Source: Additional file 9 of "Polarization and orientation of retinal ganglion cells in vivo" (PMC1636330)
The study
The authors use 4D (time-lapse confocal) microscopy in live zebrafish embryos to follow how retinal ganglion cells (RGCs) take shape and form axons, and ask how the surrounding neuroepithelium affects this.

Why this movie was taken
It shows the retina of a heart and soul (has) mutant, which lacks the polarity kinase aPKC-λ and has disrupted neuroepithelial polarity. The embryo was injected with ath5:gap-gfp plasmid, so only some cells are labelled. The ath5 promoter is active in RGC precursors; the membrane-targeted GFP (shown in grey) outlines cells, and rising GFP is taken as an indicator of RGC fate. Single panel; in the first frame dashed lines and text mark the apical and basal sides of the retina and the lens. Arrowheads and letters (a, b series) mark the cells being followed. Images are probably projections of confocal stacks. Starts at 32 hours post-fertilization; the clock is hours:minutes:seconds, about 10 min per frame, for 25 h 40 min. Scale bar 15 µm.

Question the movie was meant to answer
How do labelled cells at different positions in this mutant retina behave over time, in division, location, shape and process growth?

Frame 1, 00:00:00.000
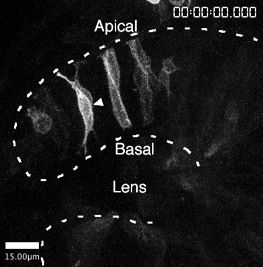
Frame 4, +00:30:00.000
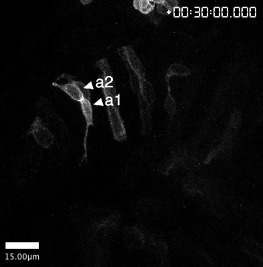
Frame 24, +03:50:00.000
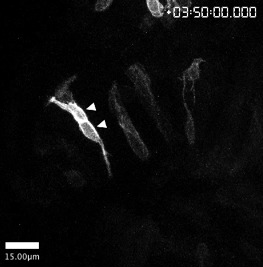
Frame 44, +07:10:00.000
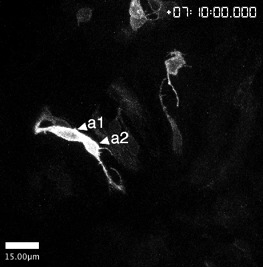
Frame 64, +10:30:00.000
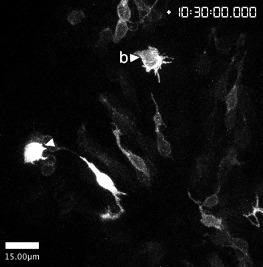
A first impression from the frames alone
A cell grew and withdrew an axon-like process, then rounded as if for mitosis; its tethered partner rounded at the same time. Seen: b sends a process basally (about 30 µm by 6 h), alongside a strand of the slender cell below it. b withdraws the process by about 8 h 20 min, becomes multipolar and brighter, and is a smooth sphere by 10 h 50 min to 11 h. The slender cell loses its apical process and is also a sphere at 11 h. Known: axon growth normally follows cell-cycle exit, whereas a progenitor may carry a long basal process. Inference: either b explored like a neuron while still cycling, or it tried and failed to rebuild a progenitor's basal process. The long contact and matched rounding suggest b and the slender cell are sisters or otherwise coupled. b's division rests on its rounding, its later opening into two bodies and the final b1/b2 labels; the slender cell's daughters were not resolved.

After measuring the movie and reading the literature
A young nerve-cell precursor reached out, withdrew, divided
In one cell of a mutant fish retina, a process about three cell-widths long grew and was lost before the cell rounded and apparently divided, at nearly the same time as the cell beside that process, so the cell was probably still a dividing precursor when it made the process.

No nuclear marker, z-stack or axon marker exists for this movie, so division, the identity of the process and sisterhood are inferred. What is seen concerns one cell.

A ganglion cell is expected to leave the cell cycle and then grow an axon. In this heart-and-soul retina, cell b near the apical border put out a thin basal process that reached about 27 µm at 6:10, near the soma of a slender neighbour in projection. It withdrew it completely by 8:00 and became multipolar. By 10:50-11:00 it was a smooth sphere, its area falling from 91 to 49 µm². It reopened in 10-20 minutes; two bodies are clear 7-9 hours later. Saturation hides any furrow, but the authors label b1 and b2.

The process was b's own: at 6:20-7:50 it shortened into b while a dimmer strand stayed with the slender cell. Earlier the two shared a neck and at 5:30 were equally bright. The slender cell rounded 10-20 minutes after b and then showed two lobes for an hour, later one outline; its division is likely, not proven.

I favour a precursor still cycling (80%). At least 11 h without division fits published terminal cycles near 12 h. That the slender cell is its sister is weaker (55%). The two touch at the start, and sister cycle times correlate in this tissue. But GFP already differed at 20 minutes (36 against 21), a1 and a dim cell rounded in the same hour, and the one annotated sister pair, a1/a2, did not divide together. Coupling through contact is unlikely: it was lost 3 h before. 

The paper names b's division, not its earlier behaviour. Figure 8a, the only figure I viewed, appears to start at b's sphere: its 14:40 span matches the movie from 11:00 to 25:40, so its 'time 0' would be about 43 hpf, not 32. Its claim that the daughters made no long neurites stands. The mother's process is at the paper's three-diameter limit, within error.

The nearest known sequence is that of ath5-lineage horizontal-cell precursors: one or two processes, then multipolar, then a further division. That b is one I put at 0.25, since its soma stayed apical and it divided early. What is left as new is one mutant cell that fully withdrew a long basal process 3 h before rounding. a1 did not do this, and 0 of 5 other movies showed it in sampled frames. Cause and any role of the mutation are untested.

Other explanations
(1) Long strand belonged to the slender cell: about 5%. For: shared neck and equal brightness to about f37. Against: at f39-48 it shortens into b and brightens with it while another strand stays with the slender cell. 
(2) b rounded but did not divide, b2 being a neighbour: about 12%. For: saturation hides any furrow; bodies separate only 5-9 h later. Against: two equally bright bodies split from one mass and authors' labels. 
(3) b a post-mitotic axon-bearing neuron that re-entered the cycle: about 6%. For: long thin neurite, rising ath5 GFP. Against: no evidence of exit; the interval is one normal late cycle. 
(4) Synchrony through coupling at the contact: under 5%. The strands parted 3 h before rounding. 
(5) Synchrony by chance or local cohort: about 40%. For: a1 (10:00-10:30) and a dim cell (f62-64) round in the same hour; a1/a2 show that sisters here need not divide together. Against: touching bodies at the start. No full mitosis census was made, so no chance rate is given. 
(6) b a horizontal-cell precursor, compatible with the best explanation: about 25%; see novel case.

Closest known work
Nearest: PMC4529032 (opened, passages): Ath5+/Ptf1a+ horizontal-cell precursors go from one or two dominant processes to multipolar and then divide again. Same order of shapes; differs: soma first moves to mid-retina, filmed about 50 hpf, wild type. 
PMC1636330 (opened): source; 12 ectopic nok cells retract a basal process while forming an axon. Same: transient basal process; differs: no division follows. 
PMC3485567 (opened, passages): sister proliferative cells have correlated cycle times; terminal cycles 12.1 ± 1.0 h. Same: near-synchrony and interval; differs: wild type, no process history. 
PMC7679139 (opened, passages): ath5+ progenitors arise asymmetrically, still divide, and sisters differ in basal process. Differs: no withdrawn process; not has. 
PMC9208757 (opened, passages): horizontal-cell precursors, elongated then spherical at mitosis. 
PMC2988773 (opened, passages): mislocalized RGCs with presumed axons in has; no division after axon growth in the passages read. 
PMC5249142 (opened, passages): atoh7-reporter+ horizontal and photoreceptor precursors still cycling. 
LEFT AS NEW: one has-mutant ath5+ cell that extends and fully withdraws a 27 µm basal process about 3 h before rounding.

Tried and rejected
Strand ownership swap (rejected for f39-48; less certain before f38). Duplicate-frame artefact (rejected). Direct view of b's furrow (failed: saturated). Automated segmentation of b before about 4:00 (dim or wrong object; area rows not used). Same sequence in S2, S6, S7, S8, S10 (not found in sampled frames). Literature on dividing axon-bearing vertebrate neurons (no close match in titles and openings). Not done: a census of all mitoses to give a chance rate for the synchrony.

